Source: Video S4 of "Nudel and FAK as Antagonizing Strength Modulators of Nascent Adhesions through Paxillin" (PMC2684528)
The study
The authors deplete the protein Nudel by RNA interference in cultured human epithelial ECV304 cells and test what it does in cell adhesion, membrane protrusion and migration.

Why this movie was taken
It is the Nudel-knockdown half of a pair; the matching control movie uses a luciferase RNAi plasmid. Cells carry pTER-Nudi-RFP (Nudel RNAi plus RFP) and also overexpress GFP-Rac1CA, a constitutively active form of the small GTPase Rac1, which promotes lamellipodia. Single panel. The first frame is the RFP image (marks cells with the RNAi plasmid; label "Nudi") and the second is the GFP image (marks cells with GFP-Rac1CA); cells positive in both are the transfectants of interest, and other cells in view may be untransfected. The remaining frames appear to be transmitted-light, relief-like greyscale images with a printed clock in minutes. Interval 2 min, monitored for 528 min. Scale bar 30 µm. In the related fixed-cell experiment, RNAi lasted about 60 h before about 12 h of Rac1CA expression; timing for this movie is not stated separately.

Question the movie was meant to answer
How do the edges, shape and spread area of Nudel-depleted cells expressing active Rac1 behave over several hours?

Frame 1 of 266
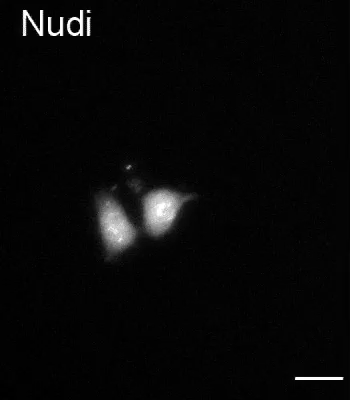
Two neighbouring ECV304 cells carry the Nudel RNAi plasmid, reported by RFP. In spreading cells generally, Rac1-GTP recruits the WAVE complex, which activates Arp2/3 to build a branched actin network that pushes the membrane out as a broad lamellipodium. New integrin adhesions must then anchor that network to the substrate, or the protrusion slips back as ruffles. Nudel is best known as a partner of Lis1 and dynein, and here its role at the cell edge is being tested. Constitutively active Rac1 keeps the protrusive signal on, so the experiment asks whether that signal is enough to spread and hold the edge when Nudel is scarce.

At the outset both cells look compact. One is an elongated wedge about 40 µm long, and the other is a rounder body about 30 µm across with a single short, tapering process pointing away from its neighbour. Neither shows a broad fan-shaped lamella, which fits weak spreading, though RFP that fills the cell would be faint in a thin sheet, so the true edges await the transmitted-light frames. RFP reports plasmid uptake, not how much Nudel remains, and Rac1CA expression is not yet shown. The small faint bodies nearby are probably cell fragments or debris.

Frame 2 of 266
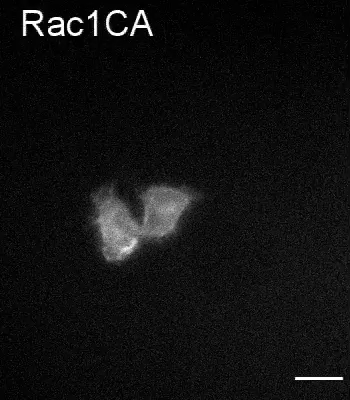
Both Nudel-RNAi cells also express active Rac1, so this pair are the double transfectants and the protrusive signal is present in each. This is a second label rather than later behaviour, so differences from the RFP image should not be read as movement. Rac1 carries a lipid-modified, basic tail that holds its active form on membranes, so GFP-Rac1CA traces the edges better than RFP. It shows that the cells meet at a narrow contact, and that the rounder cell is really angular, its "process" being the tip of a wider corner.

Even so, neither cell has a broad lamella around it; each spans only about 35–50 µm. Active Rac1 is therefore present without extensive spreading, although the control is needed to blame Nudel loss. In the wedge-shaped cell, Rac1CA is brightest in a short band along one margin near the contact, probably a ruffle where folded membrane stacks the signal, though local enrichment of Rac1 is also possible.

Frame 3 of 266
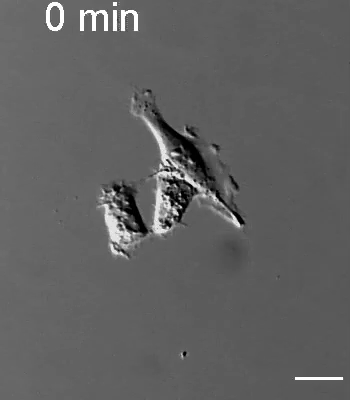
The two Nudel-RNAi, Rac1CA-positive cells start the recording poorly spread, as thick, granular wedges with ragged, spiky margins and almost no flat lamella. The switch to relief contrast, which would reveal thin edges that fluorescence can miss, supports the earlier reading. The fine spikes and the thread between the two cells may be filopodia or retraction fibres left when an edge pulled back; one frame cannot say which.

A third cell, lacking detectable RFP or GFP, presses against one transfectant, so the corner I described as free actually meets this neighbour. This cell, probably untransfected, stretches about 110 µm and holds a thin lamella along one flank, with raised folds at its rim that look like ruffles. The substrate therefore supports spreading, which suggests a limit within the double transfectants, perhaps in anchoring their protrusions. However, it lacks Rac1CA as well as the RNAi label, so it cannot replace the luciferase control.

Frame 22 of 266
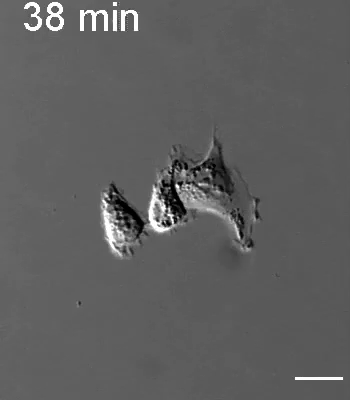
The two Nudel-RNAi, Rac1CA-positive cells keep remodelling their edges but gain no ground, staying about 40–50 µm long. Besides changing spikes, the wedge-shaped cell opens thin veils about 5–8 µm wide along its outer flank, for example at 2, 6–8 and 20 min, and each is gone or reduced to spikes within minutes. The thread between the cells was gone by 6 min, while the short bridge at their near corners persists. Active Rac1 therefore probably still drives sheet-like protrusion that is poorly anchored, although some spikes could be retraction fibres.

The unlabelled neighbour shows a productive cycle instead. One end narrows to a tail over 20–26 min, then recoils roughly 30 µm between 26 and 28 min, a jump suggesting that adhesions gave way under actomyosin tension. The body broadens as the tail comes in, and a flank process that had appeared by 20 min becomes a new pointed corner. Smooth concave edges now span its corners, as expected of a contractile cortex held at a few adhesions. Where it meets the transfectant, I cannot assign the ragged margin to either cell.

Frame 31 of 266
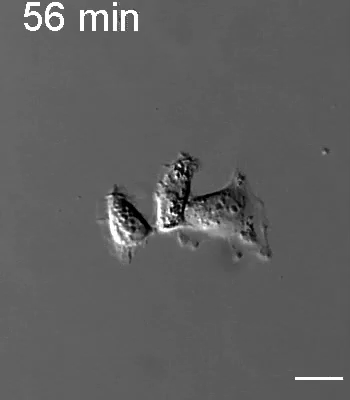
The unlabelled neighbour releases another corner and rebuilds its outline. Its pointed apex draws in about 20 µm between 38 and 44 min, leaving thin straight threads where the corner had been. These are retraction fibres, membrane still held at old adhesions, and they are mostly gone by 48 min. A smaller corner forms by 50 min, while the outer lamella persists and small flaps push out below the formerly concave margin.

This withdrawal exposes the ragged margin I could not assign: it moves with the transfectant, which is a roughly 48 µm column with a ruffling tip. At 50 min that tip opens a small fan, but within minutes it is crumpled again. The other transfectant makes a larger attempt: at 46 min a thin veil about 8 µm wide lines nearly its whole outer flank, but it is breaking up by 48–50 min and spikes replace it by 54 min. Both Nudel-RNAi, Rac1CA cells thus protrude actively yet do not consolidate the gain, probably because new adhesions are few or short-lived; excessive contraction could look similar. The bridge between them remains.

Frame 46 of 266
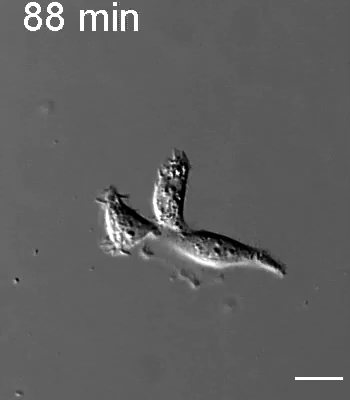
The unlabelled neighbour reverses its polarity, swinging its front to the opposite flank and turning its old outer side into a tail. The small flaps seen earlier were the start of this front: they join by 72–76 min into one continuous thin lamella, whose ruffled rim has advanced about 25 µm by 88 min. As it advances, the remaining upper corner draws in, leaving retraction fibres at 72–76 min. The outer lamella collapses by about 80 min, and the body narrows into a spindle about 80 µm long. New Rac–Arp2/3 protrusion that gains adhesions on one side, with contraction on the other, would explain this order, though neither is imaged.

The Nudel-RNAi, Rac1CA cells do not match this. The column stays about 50 µm long, its tip switching between spikes and crumpled ruffles. Its partner becomes a concave triangle with spiky corners, suggesting tension between a few attachment points. A thin veil about 6 µm wide lines its outer flank again at 76 min and is gone by 80 min, so spreading is not held. The lamella reaches the contact beside both cells, where its ownership is uncertain.

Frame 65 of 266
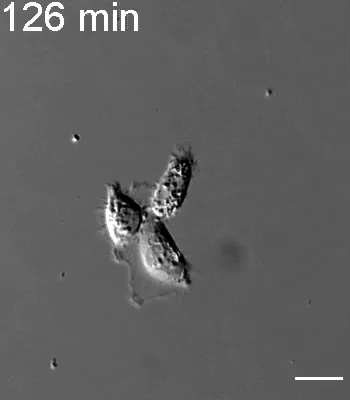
The unlabelled neighbour completes the reversal begun earlier by releasing its tail. The tail thins until about 104 min, then snaps in roughly 35 µm by 108 min, most of it between 106 and 108 min, and the body shortens from a spindle to a wedge about 50 µm long. A slow thinning followed by a fast recoil suggests that tension built until the rear adhesions failed. Its front lamella survives the recoil, but its edge changes from a continuous rim to concave spans drawn to a corner, probably pinned by a few adhesions.

The two Nudel-RNAi, Rac1CA cells become slightly more compact. The column's base rounds, narrowing its contact with the neighbour, while its tip keeps sprouting spikes and small flaps. Its partner loses its drawn-out inner corner and becomes an oval about 40 µm long, as if tension there had relaxed. From 114 min a thin veil emerges beside the column, reaching 10–15 µm into the gap by 126 min. This may be a transfectant's lamella, but the unlabelled cell could be pushing through the junction.

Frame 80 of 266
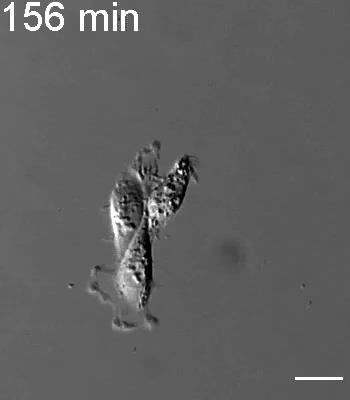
The unlabelled neighbour repeats its cycle of gripping and release. Its rear corner is drawn into a thin thread by 142 min, then recoils about 15 µm by 146 min, and the body swings into a teardrop whose narrow end stays at the junction. Its lamella keeps advancing, some 15 µm beyond its earlier margin, but splits into ruffled lobes separated by concave edges, probably because only some sectors hold adhesions.

The veil beside the column is no longer a minor fringe: it advances about 25 µm further by 156 min, with changing ruffles and folds running along it. It now appears continuous with the partner's upper end, which makes that Nudel-RNAi, Rac1CA cell its likely source, though the crowded junction still hides its root. The partner also lengthens from about 40 to 55 µm, tapering along the neighbour. If the veil is its own, knockdown does not abolish extended protrusion; whether this one stays anchored is open. The column remains about 48 µm long, with restless spikes and small flaps at its base.

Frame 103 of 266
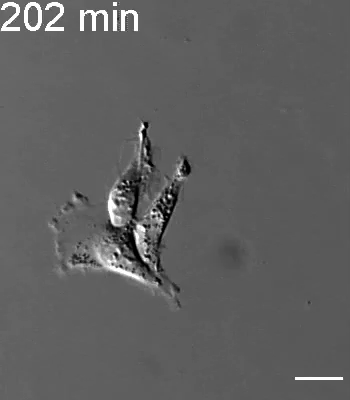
The unlabelled neighbour turns again: its rear becomes a tail by 172–178 min and is drawn in by 186 min. Small flaps on both flanks grow as this happens. The outer one widens by 202 min into a fan about 40 µm deep, with granular cytoplasm extending into its base, so this lamella probably holds enough adhesions to bear load. The opposite side tapers into a pointed tail, with a smooth, taut edge between.

The veil now joins the partner's tapering body, strengthening its assignment to that Nudel-RNAi, Rac1CA cell. It narrows to a knob-tipped stalk by 172 min. Its tip later advances about 10 µm and holds, while side fringes open at 186–194 min and shrink, leaving fine threads. The partner's lower taper also withdraws. The column lengthens from about 50 to 70 µm as its base slides along the neighbour, its own tip shrinking to a knob. Both thus elongate, apparently held at few points, without gaining a broad lamella; pulling by the neighbour may contribute.

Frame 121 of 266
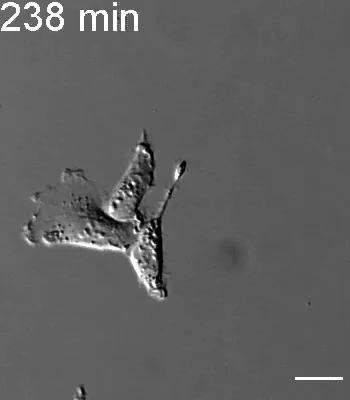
The unlabelled neighbour again resolves a front–rear tug-of-war in favour of its front. Its tail recoils about 30 µm between 218 and 220 min, leaving fine fibres, a jump that suggests sudden adhesion failure. A flap then opens briefly along the freed side, but a taut edge replaces it as the ruffled lamella moves about 15–20 µm outward.

The column, a Nudel-RNAi, Rac1CA cell, draws its cytoplasm into a body about 50 µm long. Its stalk thins to a roughly 35 µm thread while the terminal knob barely moves. That knob must still be attached, so not all its adhesions are short-lived, as I had suggested. The thinning began before the neighbour's recoil, so that recoil did not start it. At its base, a small veil at 220 min shrinks to a ruffling corner.

Its partner's granular cytoplasm fills the former stalk. Spiky fringes surround it through 234 min, then largely vanish, leaving a compact column and a short terminal spike: protrusion again without lasting spread.

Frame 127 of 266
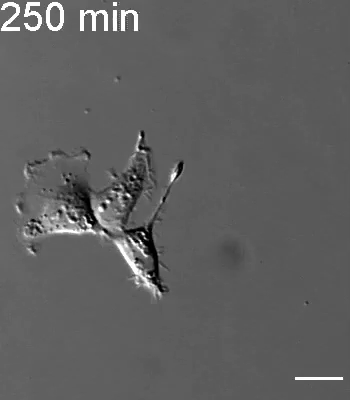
The unlabelled neighbour now pulls its rear away from the shared junction while its front widens. Between about 242 and 248 min its body withdraws 20–25 µm, leaving only a thin strand to the column, and its granular cytoplasm gathers behind a lamella that broadens and advances about 10 µm. This probably reflects contraction of the body toward a better-anchored front.

Both Nudel-RNAi, Rac1CA cells deform with it, so the contacts probably bear load. The partner's base shifts about 10 µm toward the neighbour, while the column's upper end is drawn into a taut, concave corner. The column's knob scarcely moves, further evidence that it is anchored, and the straight spikes along its slightly withdrawn outer flank are probably retraction fibres, though filopodia remain possible.

Protrusion continues in both: a small fan at the partner's tip at 240 min and thin veils at the column's base at 244 and 248 min each give way to spikes or narrow fringes within minutes, without lasting spread.

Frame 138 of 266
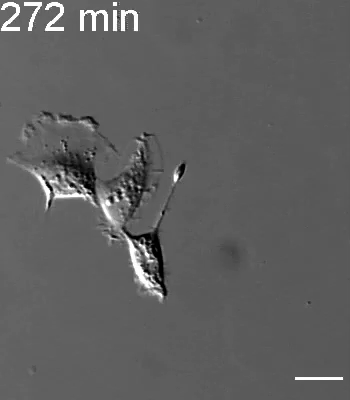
The unlabelled neighbour turns its front about a quarter-turn and pulls its old outer-rear corner in behind it. Its ruffled lamella advances 20–25 µm, while that corner narrows to a spike by 268 min and draws in 10–15 µm, leaving taut concave edges. Contraction between a few remaining adhesions would explain these edges. The strand linking its base to the column is no longer distinct by 268 min, so it now clearly touches only the partner.

The partner, a Nudel-RNAi, Rac1CA cell, repeatedly opens a thin veil along its flank facing the column's stalk. It spreads by 258–262 min, is largely crumpled at 264–268 min, then reopens about 10 µm wide at 272 min, crossed by a spike. Active Rac1 can therefore still produce sheet-like protrusion under knockdown; its quick collapse again suggests poor anchorage. The tip barely advances.

The column stays compact, its knob and thread almost fixed, with only narrow fringes at its base. A ragged fringe appears where it meets the partner, but its owner is unclear.

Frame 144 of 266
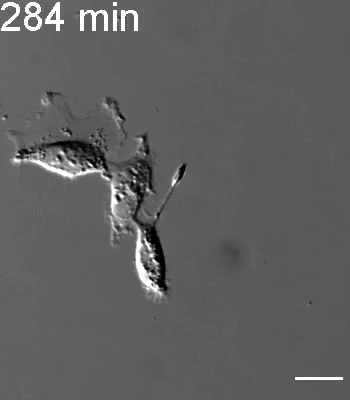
The unlabelled neighbour settles its quarter-turn into a clear front–rear layout, with a crescent-shaped body lying crosswise behind its lamella. Its trailing spike empties between 272 and 274 min, leaving a retraction fibre that fades after 280 min, and the rear margin then draws in about 12 µm as a smooth, taut arc. The lamella gains a similar distance, but only as two ruffled lobes with a concave edge between them from about 278 min, so adhesion probably holds in sectors.

The ragged fringe I could not assign now appears to belong to the partner, since it stays on that Nudel-RNAi, Rac1CA cell's base as the column's contact shifts about 10 µm. It reaches 15–20 µm, yet remains narrow and tattered. The partner's flank veil breaks into spikes by 274–276 min, folds against the body at 278 min, partly reopens, then crumples again by 284 min: protrusion persists without consolidation.

The column slims into a spindle; its knob stays anchored, and its base carries only short fringes.

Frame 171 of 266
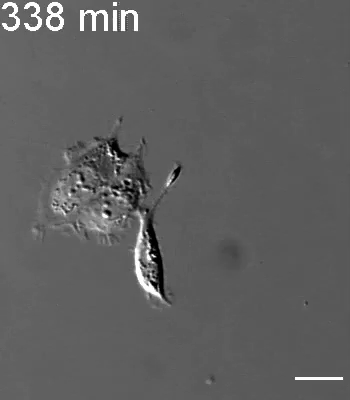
The unlabelled neighbour reverses its front, turning the taut rear into a lamella and swinging back against its partner. A flap opens from the smooth rear margin by 290 min and reaches about 25 µm by 310 min, while the outer tail pulls in and leaves fine fibres. The old front then shrinks, and by 330 min its side is one straight, tense edge, as expected of contraction between a few adhesions. By 338 min a corner there has withdrawn and spiky fringes border the formerly taut edge.

The partner, a Nudel-RNAi, Rac1CA cell, lies alongside as a narrow ridge until 310 min, its ragged basal fringe still present, then flattens into a shared sheet about 60 µm across. I can no longer trace the boundary, so overlap or close apposition is likely, and fusion is not shown. This may be its first real spreading, but the neighbour supplies much of the area and could be pulling it flat.

The column holds no lamella: a small fan at its base at 290 min is gone by 294 min, leaving a spindle with a pointed base, its knob nearly fixed.

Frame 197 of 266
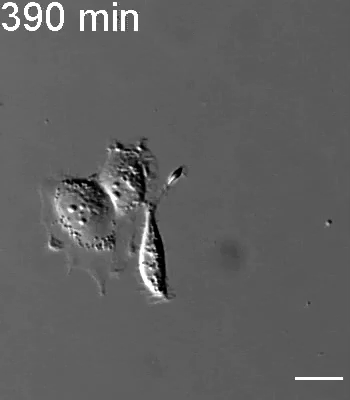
The shared sheet resolves into two cells, arguing against the possible fusion. From 356 min a furrow appears between two nuclei already distinct beforehand, and by 364 min it is a sharp border, as expected where apposed cells thicken along a contact; neither rounded up to divide.

The unlabelled neighbour repolarises again. A lamella with ruffled lobes grows from its lower margin from 346 min, while its opposite corner is drawn into a tail that is a thread by 382 min and gone by 390 min. The body then rounds, leaving a lamella reaching nearly 30 µm beyond it, with concave edges pinned at a few points.

The partner, a Nudel-RNAi, Rac1CA cell, stays flatter than its earlier ridge, about 45 by 30 µm, so some of its spreading was real, though modest. Its free end fills in between spikes as a thin sheet by 372 min, then folds into ruffles by 382 min, again suggesting weak anchorage. The column keeps its spindle shape, anchored knob and short basal fringes.

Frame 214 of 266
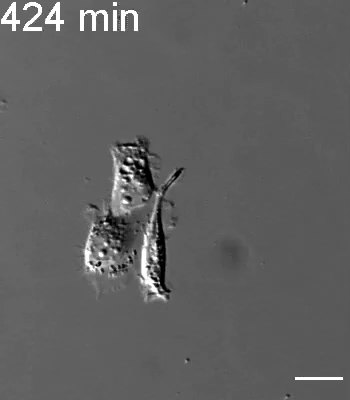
The unlabelled neighbour pulls its body forward into the lamella it had built and slides from the partner's side to its base. The nucleus shifts about 35 µm as its outer flank withdraws, leaving short fibres, while the front barely advances. Its ruffled sheet shrinks to a fringe of roughly 10 µm by 424 min, so contraction now outpaces protrusion on that side.

The partner, a Nudel-RNAi, Rac1CA cell, loses its modest spread. Its flank veil is reduced to spikes by 406 min, and it narrows to about 25 µm while its tip keeps ruffling. Round vesicles become prominent beneath the tip from 402 min. These may be macropinosomes, which active Rac1 can promote when ruffles fold back, but uptake is not shown.

The column's thread becomes too faint to follow at 406–412 min, yet by 418 min a thicker stalk runs straight to the still-fixed knob, and the knob thins. Cytoplasm probably refilled a surviving thread, although a new process reaching an isolated knob cannot be excluded. From about 416 min a spiky fringe opens beyond the column's free flank. Its owner is unclear, because the neighbour's granules gather along the column's other side at the same time.

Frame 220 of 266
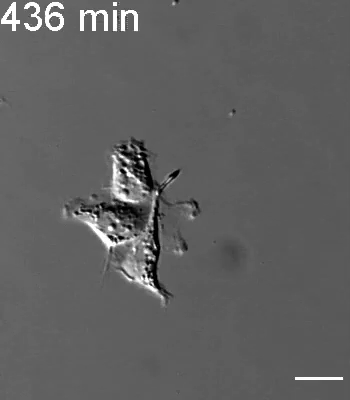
The unlabelled neighbour gives up its lower front and stretches along a new axis, with its polarity unsettled. Its lower edge draws up 15–20 µm, leaving a long retraction fibre from 428 min, while flaps at its outer upper corner join the body as a ruffled, granular projection about 15 µm beyond the earlier margin. The taut edge between them fits contraction between a few adhesions. On the opposite side, beyond the column, the spiky fringe becomes two ruffled lobes reaching about 25 µm, with a concave edge between them. Their thin sheet and thickened rims resemble the neighbour's earlier lamellae, so it may be pushing beneath the column, though the column could own them.

The column, a Nudel-RNAi, Rac1CA cell, flattens at its base for the first time. A sheet opens toward the neighbour at 426–428 min, meets it by about 432 min, and makes a triangle roughly 30 µm wide at 436 min. Granular cytoplasm enters it, so it is probably the column's own, although remnants of the neighbour's lamella may contribute. My view that this cell only makes narrow fringes needs revising; whether the sheet holds is open. The partner keeps ruffling without spreading, and the column's knob stays anchored.

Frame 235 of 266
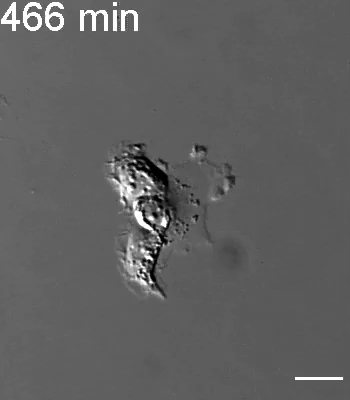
The unlabelled neighbour crawls between the two transfectants, turning its outer projection into a tail and feeding a front beyond the column. The tail thins until about 458 min, then draws in roughly 35 µm by 464 min, leaving a thickened body about 20 µm across. Beyond the column, the ruffled lobes advance about 20 µm and dark granules enter their base from 442 min. These lobes are therefore probably the neighbour's lamella passing beneath the column, though the crossing itself is hidden. Contraction toward this better-held front would explain the tail's release.

The column, a Nudel-RNAi, Rac1CA cell, loses its long-lived anchor. Its knob and stalk vanish between 442 and 444 min, just after the lamella reaches them, leaving a bright bead at its upper end, as if the stalk recoiled into the cell. The lamella may have displaced those adhesions. The column shortens to about 40 µm and its basal sheet narrows to ragged fringes, so that spreading did not hold. The partner thickens and keeps ruffling, without a broad lamella clearly its own.

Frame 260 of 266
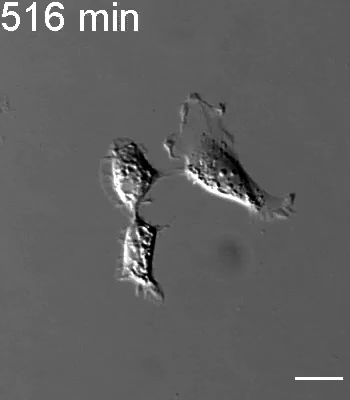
The unlabelled neighbour migrates out from between the two transfectants, confirming that the lamella crossing beneath the column was its own. Its body flattens behind that sheet by 482 min and follows it, moving about 50–55 µm overall (about 1 µm/min), probably because front adhesions hold while contraction draws the rear into a smooth, taut arc from 490 min. Its front then divides: one ruffled lobe advances about 30 µm while a small fan holds the opposite corner, stretching the cell to over 90 µm by 516 min. Contacts thin into strands; the one to the column parts after 508 min, the one to the partner persists.

The two Nudel-RNAi, Rac1CA cells barely travel, the partner staying about 45 µm long and the column, re-extending, about 50–55 µm. The partner's drawn-out side relaxes as the neighbour pulls away, and by 508 min a narrow bridge joins it directly to the column. Thin veils open along the partner's outer flank, as at 472 min and, about 8 µm wide, at 516 min, while the column narrows and its margins remain spiky. Freed from crowding, neither has yet spread broadly, so crowding alone is an unlikely explanation.

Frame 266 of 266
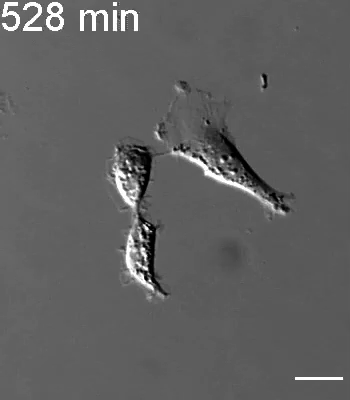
The unlabelled neighbour resolves its divided front in favour of one side. Its large ruffled lamella advances another 5–10 µm, while the fan at the opposite corner shrinks to a narrow fringe by 524 min, leaving a granular, tapering tail. The rear margin stays a taut arc, as expected of contraction between these two ends. Its strand to the partner survives but shortens from about 20 to 14 µm as both attachment points shift.

The two Nudel-RNAi, Rac1CA cells end nearly as compact as they began, the partner about 45 µm and the column about 50 µm long, joined by a thin bridge. The partner's flank veil largely breaks down by 518–520 min, spikes at its tip give way to a ruffled fold by 526 min, and a thin flank veil is open again at 528 min. A thin sheet along the column's lower end at 522 min shrinks. Active Rac1 thus probably kept driving protrusion to the end, with spreading only modest and transient, consistent with poor anchorage. Adhesions were not imaged, and attributing this to Nudel loss requires the luciferase control.

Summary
Rac1-GTP normally drives branched actin assembly through WAVE and Arp2/3; adhesions then hold the protrusion while contraction moves the body [PMC7407199]. Here two Nudel-RNAi, Rac1CA-positive cells keep protruding but rarely hold new ground. They start as spiky wedges at 0 min, then make fans, ruffles and veils 5–10 µm wide that usually collapse within minutes (for example on the partner's flank at 46, 76, 262 and 472 min). One, "the column", elongates to about 70 µm by 202 min, leaving a thread and anchored knob that last until about 442 min. It opens a basal sheet about 30 µm wide at 436 min, which soon shrinks. Its partner flattens modestly, to about 45 by 30 µm, at 338–390 min, then narrows by 424 min. They end about 45 and 50 µm long, having moved little.

An unlabelled neighbour repeatedly extends a broad lamella, reverses direction and snaps in its tail, often within 2–6 min (26–28, 104–108, 218–220 and 458–464 min). It crosses beneath the column and leaves after 470 min. Poor anchorage probably explains the difference, but adhesions were not imaged.

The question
Nudel-depleted cells with active Rac1 have restless, spiky edges, compact or elongated shapes, and only small, temporary gains in area. Frames 1–3 show the double labelling and poor initial spreading; 26, 46, 127 and 266 show it continuing; 171–197 and 220 show the exceptions. The movie answers the descriptive question fairly clearly. The matching luciferase control movie supplies the contrast: its two Rac1CA cells already form thin sheets covering roughly 11,000–13,000 µm² together in the GFP image, against about 1,700–2,000 µm² for this pair, and they stay flat with broad lamellae for 398 min. The difference was thus present before recording began, so neither movie shows how it arose. Attribution to Nudel remains limited: each movie follows two transfectants, neither measures Nudel, there is no rescue, and Rac1CA levels cannot be compared because display scaling is unknown. The neighbour lacks both labels, so it is not a control. Identities were followed by eye through crowded contacts, without later fluorescence.

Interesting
1. The column keeps one distal knob nearly fixed for about four hours (roughly 10–15 µm of drift), so some adhesion survives; this is well supported. The knob vanishes within one 2 min interval, just after a lamella reaches it, perhaps because that lamella displaces its adhesions, which is a guess. Paxillin or integrin imaging, with TIRF, could test this.

2. The neighbour's lamella passes beneath the column at about 416–470 min instead of stopping. The crossing is likely, since the cell emerges on the other side. Loose adhesion of the column could allow it, but in the control movie a smaller, granular cell also crosses the margin of a spread Rac1CA cell at about 250–330 min, so weak contact inhibition in this line is at least as likely. Interference reflection or confocal sections, with staged collisions against control and knockdown cells, could distinguish these.

3. Round vesicles gather under the partner's ruffling tip from 402 min. Ruffles arise when a lamellipodium lifts off the substrate and can close into macropinosomes, but in other cells hyperactive Rac1 hinders that closure [PMC10212538], so diversion of membrane into uptake is only a guess. Confidence is low, because vacuoles or stress could look similar. Fluorescent 70-kDa dextran uptake, with and without the macropinocytosis inhibitor EIPA and Nudel rescue, would test it.

